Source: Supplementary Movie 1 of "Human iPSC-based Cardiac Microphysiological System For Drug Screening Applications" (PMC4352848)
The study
The authors build a microfluidic device in which cardiomyocytes derived from human induced pluripotent stem cells form a small 3D tissue in a central chamber. Media channels alongside connect to it through 2 µm wide microchannels meant to act like an endothelial barrier. They use the device to test heart drugs.

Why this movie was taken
It is a fluorescence recovery after photobleaching (FRAP) experiment to characterise transport of a small tracer in the device. According to the methods, the tissue was fixed, so it does not beat, and was imaged at room temperature. Green is 4 kDa FITC-dextran, a fluorescent tracer flowed in at 20 µL/h; it is not a cell-specific marker. Single confocal view, 40× water objective, 488 nm laser. Protocol: 10 pre-bleach images at low laser power, a full-power bleach in a circular region 10 µm in diameter, then low-power imaging. The frame interval is not stated, and the frames carry no clock or scale bar. The exact position in the device is not stated.

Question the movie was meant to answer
How does tracer fluorescence in the bleached region behave over time, and what does this say about transport in the tissue?

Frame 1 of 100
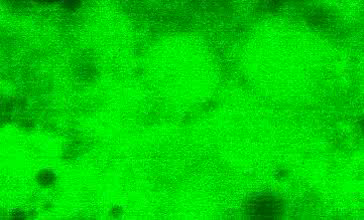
The fixed human iPSC-derived cardiomyocyte tissue is acting here as a porous bed filled with 4 kDa FITC-dextran, and no bleached disc is visible yet, which fits the pre-bleach baseline. In the working device, medium flows through side channels, and the 2 µm microchannels are meant to shield the cells from that flow while nutrients and drugs pass, as an endothelium would. Inside the tissue, small molecules should then move mainly by diffusion around cells and matrix. Fixation stops beating and active uptake, so tracer movement should be passive.

The tracer has already permeated the tissue: signal is widespread but uneven, with broad, rounded bright domains separated by dimmer bands and small, sharply dark spots. Dark spots probably mark structures that exclude dextran, such as dense cell material or lipid droplets. The rounded bright domains could be fluid-filled gaps, or cell bodies or nuclei entered because fixation made membranes leaky; without a membrane or nuclear marker, the frame cannot decide. Signal near saturation in places could hide real concentration differences.

The bleach will destroy fluorescence in a 10 µm circle without removing the dextran. Any refilling must come from unbleached tracer moving in, its speed reporting mobility and its completeness the mobile fraction.

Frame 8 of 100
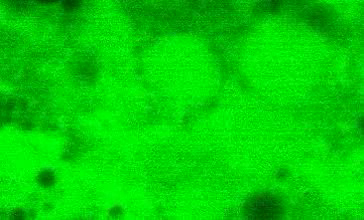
The tissue is still at its pre-bleach baseline: no bleached disc has appeared, and the bright domains, dim bands and dark spots keep their places and relative brightness apart from small frame-to-frame flicker. Nothing contracts or drifts, as expected of fixed cardiomyocytes, so any later local change should reflect the tracer rather than moving cells. There is also no clear progressive fading, so the low-power imaging is costing little dextran fluorescence, although near-saturated areas could hide a small loss.

A stable pattern does not mean still molecules. The 4 kDa dextran is probably exchanging by diffusion all the time, with equal traffic in and out of each region leaving no visible trace; the bleach is needed to expose that exchange.

The two large rounded domains have smooth convex outlines with dim borders. That leans toward permeabilised nuclei or cell bodies, since gaps between packed cells tend to be angular, but it remains a guess.

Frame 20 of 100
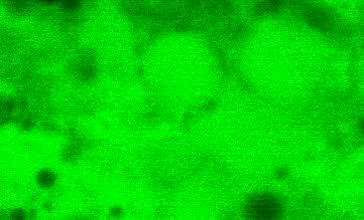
The tissue shows no bleached disc yet, and the dextran pattern is unchanged beyond flicker: the two rounded domains, their dim borders and the tracer-poor spots all persist. Both domains have kept their brightness to within about 1% since frame 8. The tracer-poor spots do not fill in, so they probably exclude 4 kDa dextran or hold very little accessible fluid, rather than being spaces the tracer is still slowly entering.

The protocol calls for ten pre-bleach images, but the baseline here runs longer. Each frame carries its own noise, so these look like separate images rather than ten images each shown twice, and this run may simply have had a longer baseline. A bleach erased between frames is unlikely but cannot be excluded: a 10 µm circle of dextran this small would refill within roughly a tenth of a second in free water, where 3-4 kDa dextran diffuses at about 130-150 µm²/s (PMC3821608). This interval gives no recovery rate or mobile fraction.

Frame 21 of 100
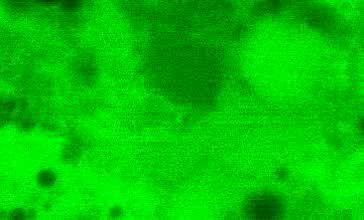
The bleach has now destroyed much of the FITC fluorescence in one of the two rounded domains, turning hidden exchange into a measurable deficit. That domain falls within one frame step to about 56% of its baseline, while its neighbour keeps about 99%, so this is a local loss rather than general fading. The dextran itself should still be there, with its fluorophore destroyed.

The loss is nearly even across the domain and follows its slightly oval outline rather than a perfect circle. Bleached and unbleached dextran therefore probably mixed inside the domain during the bleach, while its border held most of the bleached tracer in. Tissue around the domain has also lost about 10%, yet the neighbour's near side is almost spared while open tissue just as far away loses about 12%. Stray light should not respect that border, so bleached dextran has probably already spread through the space outside the domains, although bleaching above and below the focal plane could contribute.

If the deficit is close to the 10 µm target, the domain is about nucleus-sized, though that does not identify it.

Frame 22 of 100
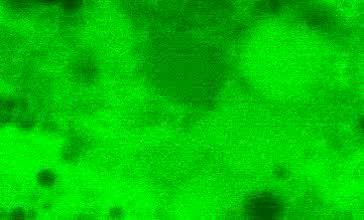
The bleached domain is already regaining fluorescent dextran. Its interior rises from about 56% to 61% of baseline in one frame step, roughly a tenth of the lost signal and far more than the baseline flicker of under half a percent. Its outline stays just as sharp.

The rise is even across the interior rather than confined to a rim closing inward. That suggests tracer mixes quickly inside the domain but crosses its border more slowly, or that much of it arrives from above and below the focal plane. Some bleached fluorescein can also recover in place without any transport, and that too would look even.

Meanwhile the unbleached neighbour loses one to two percent, although it was almost untouched one frame ago. Recovery in place cannot do that, but bleached dextran arriving late through the neighbour's own border could. The change is small, so it needs to persist before being trusted.

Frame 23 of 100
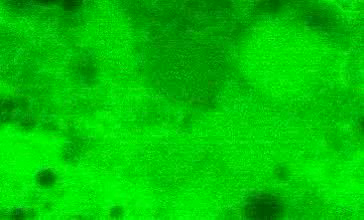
The bleached domain keeps refilling with fluorescent dextran, reaching about 65% of baseline, so about a fifth of the lost signal is back two frames after the bleach. The gain is again far above flicker.

The deficit keeps a sharp edge at the domain's outline, no wider than at frame 21, and its interior remains even. Free spreading through a uniform gel would have begun to blur that edge. The domain therefore behaves as a well-mixed compartment whose border limits exchange, although supply from out of focus could also fill it evenly.

The bright tissue just outside the domain is recovering too, while the unbleached neighbour has dimmed a little further. That fits bleached dextran moving away through the surrounding space and entering the neighbour slowly. Fluorescein recovering in place would not dim a neighbour, so that alternative is weaker as the whole explanation. A rate in real time is out of reach without the frame interval.

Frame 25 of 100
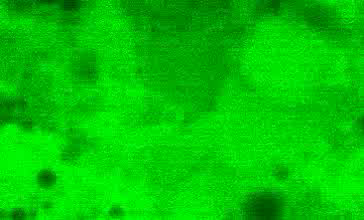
The bleached domain continues to exchange bleached for fluorescent dextran and has regained about a third of its loss, reaching about 70% of baseline. The bright tissue just outside has recovered faster, regaining around half of its own smaller loss since frame 21. Tracer thus appears to redistribute more quickly in the space between domains than across a domain's border.

The deficit still ends at the domain's outline on every side. Where the lower left looks blended, the rising interior is simply matching the brightness of that tissue, and coarse video compression in this frame adds to the effect. Filling is even to within a few percent, so no side is clearly the main supply.

The neighbour is now about 4% below its baseline, having dimmed gradually since the bleach while the brightest distant tissue lost about 1%. Bleached dextran has therefore probably entered it. The dark spots keep their places, so the tracer is moving rather than the tissue.

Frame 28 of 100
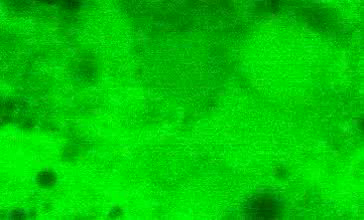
The bleached domain keeps regaining fluorescent dextran, reaching about 75% of baseline, or a little over two fifths of the lost signal. The steps are getting smaller as the difference between inside and outside shrinks. Without a frame interval, I cannot say how much slower this exchange is than in water.

As the interior brightens, the narrow band facing the neighbour and the small spot at the lower corner stand out as darker than it. Both were dim before the bleach, so they are mainly tracer-poor structures, perhaps membrane or dense cytoplasm. They also lost some signal at the bleach and are regaining it, so they are not wholly free of tracer.

The neighbour is smooth again, so its patchiness at frame 25 was compression, but its overall brightness remains about 4% below baseline. That loss has stopped growing, as expected if bleached dextran entering it is now balanced by fluorescent dextran coming back.

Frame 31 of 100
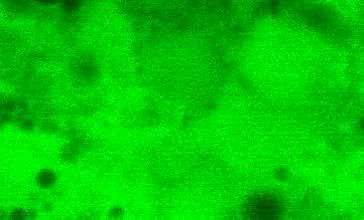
The bleached domain passes about half recovery of its lost dextran fluorescence in this interval, reaching about 80% of baseline. Its unbleached neighbour is unchanged, still about 4% below baseline, so the gain is local refilling and not a field-wide rise. The neighbour remains clearly brighter, so recovery is incomplete.

The deficit is still even inside and still ends sharply at the domain's outline, ten frames after the bleach. If 4 kDa dextran spread freely across this outline, the edge should by now be several times broader. The border is therefore probably the slow step, with rapid mixing on its inner side. Exchange from above or below the focal plane would also have to cross that border if the domain is a closed rounded body.

The domain now stands out better from the dim tissue above it and the band facing its neighbour. Tracer is returning to a space dextran can occupy, while its tracer-poor borders remain. Recovery has not levelled off, so no immobile fraction can be called.

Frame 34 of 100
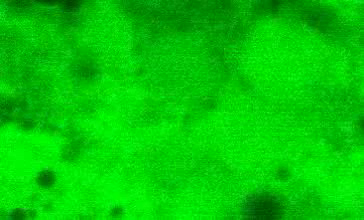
The bleached domain is still regaining fluorescent dextran, reaching about 82% of baseline, or nearly three fifths of the loss. Its neighbour stays steady about 4% below its own baseline, so the narrowing gap between them is genuine refilling.

The interior is far brighter than the dim tissue above it, a level it passed within a step or two of the bleach. Recovery does not stop at that tissue's level, as expected if the domain has more dextran-accessible volume and exchange is restoring its original share. The proper endpoint is therefore the domain's own pre-bleach brightness, not the average of its surroundings.

The dim band between the domains and the dark corner spot persist, and nothing drifts. Gains per step are smaller than just after the bleach, as passive exchange gives once the concentration difference shrinks, and there is no plateau yet.

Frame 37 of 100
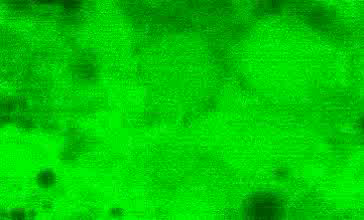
The bleached domain continues to regain fluorescent dextran, rising over these three steps from about 82% to 85% of baseline. About two thirds of the lost signal is back. The gain is several times the flicker, while the unbleached neighbour does not change, so this is local exchange and not a field-wide shift.

Each step now returns less than in the first frames after the bleach. That fits passive refilling, because a smaller concentration difference drives less net movement even though individual molecules cross as fast as before. A more slowly exchanging or transiently bound fraction could add to the slowing.

The blocky edges along the domain's lower left are coarse video compression, as at frame 25, not a new barrier to tracer. The dim band between the domains and the tracer-poor spots hold their places, so the fixed tissue itself has not moved.

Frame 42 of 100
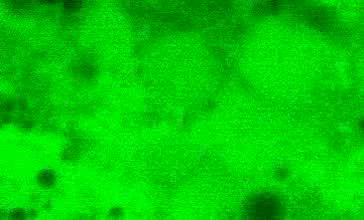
The bleached domain gains clearly over these five steps, from about 85% to 88% of its baseline, so nearly three quarters of the lost dextran fluorescence has returned. Its neighbour is nearly steady, and the domain remains dimmer than it. Exchange is slower than at first but has not stopped. The remaining gap could be dextran still equilibrating or a bound or trapped fraction, and the frames cannot yet separate these.

The domain's upper and right outline is easier to trace, and thin dim borders follow both domains and converge between them. This suggests that each rounded body has its own tracer-poor margin, probably membrane or dense perinuclear material, rather than both being parts of one fluid gap. The deficit still ends at that outline with an even interior, so the margin remains the likeliest slow step. Its lower left side is hard to see only because inside and outside are similarly bright there.

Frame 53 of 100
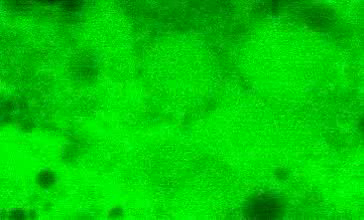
Fluorescent dextran is still returning to the bleached domain, now slowly: about three percent of baseline over these eleven frames, bringing the recovered share to about four fifths of the loss. The interior brightens gradually, without a jump. Its unbleached neighbour has also begun to brighten very slightly. That fits bleached tracer diluting out of the whole area, so that the reservoir supplying both domains is itself recovering.

The domain thus refills in a fast early part and a long tail. Slow recovery of the surroundings can explain some of that tail. Slow passage through the margin, crowded contents or transient binding could produce the rest.

As the interior fills, the faint dim margin along its lower left side, joining the dark corner strip, shows again. The tracer-poor border probably continues around that side too. Dextran must cross or bypass it, perhaps through fixation-made leaks.

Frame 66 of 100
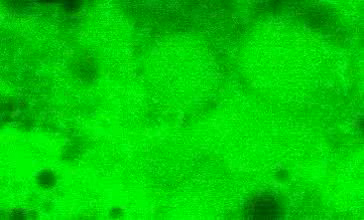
The bleached domain is still approaching exchange balance: over these thirteen steps it gains about two percent of its baseline, less than over the previous eleven but more than flicker. About 85% of the lost dextran fluorescence has returned, and the domain stays a little dimmer than its unbleached neighbour. Most of the 4 kDa dextran that can enter this space is therefore probably mobile. With the rise continuing, the remaining gap cannot be assigned to bound or trapped tracer.

The neighbour and the tissue around it also creep upward, so imaging fade is not what holds the domain back. They are probably recovering from the bleached dextran that spread into them.

The dim margin along the lower left side persists throughout, with patches joining the corner strip. The margin looks patchy, so dextran could pass through gaps, though the focal plane may simply cut it unevenly.

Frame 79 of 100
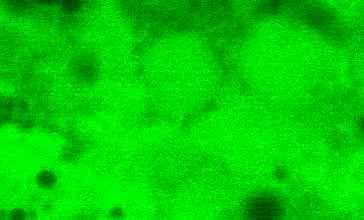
The bleached domain is near exchange balance but still gaining slowly: over these thirteen steps it adds between one and two percent of its baseline, bringing recovery to nearly nine tenths of the loss. The neighbour rises by about half as much and the brightest distant tissue by less, so part of this gain is continued refilling and part a shared slow rise. Individual 4 kDa molecules probably keep crossing in and out, with nearly equal fluorescent fractions on both sides leaving little trace.

This is a slow tail rather than a plateau. The small remaining gap need not be bound tracer, since it is still closing, and imaging fade is unlikely because tissue away from the bleach does not dim. The dim margins and tracer-poor spots have neither filled nor moved, so the recovered dextran has returned to the same accessible space without visibly building up in those structures.

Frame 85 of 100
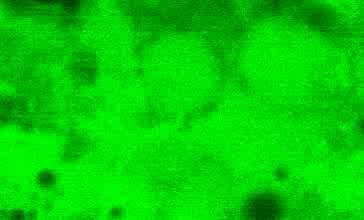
The tissue changes little over these six steps. The bleached domain gains just under one percent of its baseline, but its neighbour and distant tissue rise by nearly half a percent as well, so little of this can be called refilling. About nine tenths of the lost fluorescence has returned. The domain remains only slightly dimmer than its neighbour. The streaked look of this frame is coarser video compression across the whole field; the neighbour's average brightness has not fallen.

The two rounded domains again look alike, each brighter than its dim margin, much as before the bleach. The bleach therefore seems to have removed fluorescence without visibly altering how much dextran each compartment can hold, and passive exchange has largely restored the original pattern. Six steps are too few to separate a plateau from the slow tail seen up to frame 79, so the small remaining gap still cannot be assigned to immobile tracer.

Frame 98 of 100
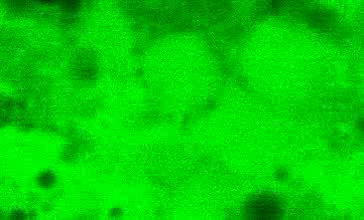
The dextran distribution is now nearly steady: the bleached domain rises by less than one percent over these thirteen steps, and its brightness relative to the unbleached neighbour does not measurably change. It stays about one to two percent dimmer than that neighbour. This is the first long interval without measurable refilling, so exchange balance has probably been reached or nearly so, although a very slow tail or a small immobile fraction remains possible.

Across the movie, a sudden loss was followed by immediate refilling that slowed and restored about nine tenths of the lost signal, so most of the 4 kDa dextran in this space is mobile. Passive exchange is the likeliest process: the fixed tissue does not move, and no consistent sweep of bleached tracer marks flow, though slow flow cannot be excluded. The deficit stayed even and sharp-edged while it filled, so crossing the domain's border probably set the pace more than diffusion inside it. The dim margins and tracer-poor spots persist. Fixation may have opened membranes, so living cells could exchange tracer differently, and this local test does not measure the microchannel barrier itself.

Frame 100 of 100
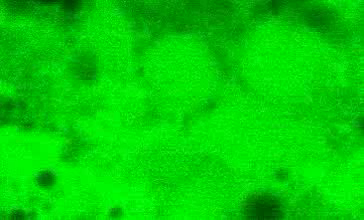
The tissue ends the movie with no clear change in dextran distribution over these two steps, so the bleached domain is still at or near exchange balance. It ends at about 96-97% of its own baseline, with about 92% of the lost signal regained. Before the bleach it was about one percent brighter than its neighbour, and it now ends about one percent dimmer, so a small real deficit remains. The neighbour has itself recovered to within about one percent of its baseline. The dim margins and tracer-poor spots hold their places, and dextran has not visibly filled them.

These figures are display brightness: the domain began near the top of the display range, which could hide part of the original deficit. A proper mobile fraction or diffusion coefficient would need the raw intensities and the frame interval. Most cardiac drugs are much smaller than 4 kDa, so they would probably diffuse faster through similar tissue, although binding or uptake in living cells could slow them.

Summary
The fixed iPSC-cardiomyocyte tissue behaves as a passive, compartmented bed in which 4 kDa FITC-dextran occupies some spaces and is largely absent from others. Times are frame numbers, because the interval is unknown. Through frame 20 the tracer pattern was stable: two bright rounded domains, dim margins and dark spots. At frame 21 the bleach cut one domain to about 56% of its baseline and dimmed the tissue around it by about 10%, but barely touched the neighbouring domain. Refilling was clear from the next frame. About a third of the loss was back by frame 25, half by about frame 31, four fifths by frame 53 and nine tenths by frame 85. Little further change relative to the neighbour followed to frame 100, when the domain stood at 96-97% of baseline. The deficit stayed even inside and sharp at the domain's outline while it filled. Meanwhile the neighbour dimmed by about 4% over the first few frames after the bleach and later recovered. The tissue did not move, so the likeliest process is passive exchange of bleached for unbleached dextran, fast within each space and slower across the domain's border.

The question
The movie answers this partly. Fluorescence falls abruptly (frames 20–21), refills quickly at first and then with a long tail (22–85), and is nearly steady by the end. About 92% of the lost signal returns, or about 95% when judged against the neighbour, so most dextran in this space is probably mobile. Because border crossing seems to set the pace, a simple free-diffusion fit to this spot would probably underestimate diffusion in the surrounding space. The absence of a consistent sweep of bleached tracer favours diffusion, but does not exclude slow flow. The movie alone gives no diffusion coefficient, since it lacks a frame interval and raw intensities. Signal near the top of the display range and possible in-place fluorescein recovery leave the mobile fraction approximate; imaging fade looks negligible. One spot in fixed tissue cannot test the microchannel barrier or transport in living cells.

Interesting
1. Dextran fills two rounded, dim-bordered domains. They could be nuclei or cell bodies opened by fixation, in which case the FRAP partly measures exchange across a cell or nuclear border. Confidence is low to moderate. DNA and membrane stains, plus dextran in live tissue, would test this.

2. The bleached domain refills like a well-mixed compartment behind a leaky border: its deficit stays even and sharp-edged, whereas free diffusion would have blurred the edge several-fold. Confidence is moderate, since in-place recovery of fluorescein could also keep the edge sharp. Bleaching a small spot inside one domain, and then a whole domain, with several dextran sizes, would help: mixing inside should be fast and border-limited recovery slow.

3. The unbleached neighbour dims late, after the tissue between the two domains has already dimmed. This probably shows bleached dextran spreading through the surrounding space and then entering another compartment. Confidence is moderate, as the change is only about 4%. Bleaching the space between the domains and watching both would test it.

4. Small dark spots never visibly fill. They could be lipid droplets, dense organelles or other structures that exclude dextran, reducing the volume open to solutes. Confidence is high that they stay tracer-poor, but low on identity. Lipid and mitochondrial stains, or a much smaller tracer, could identify them.

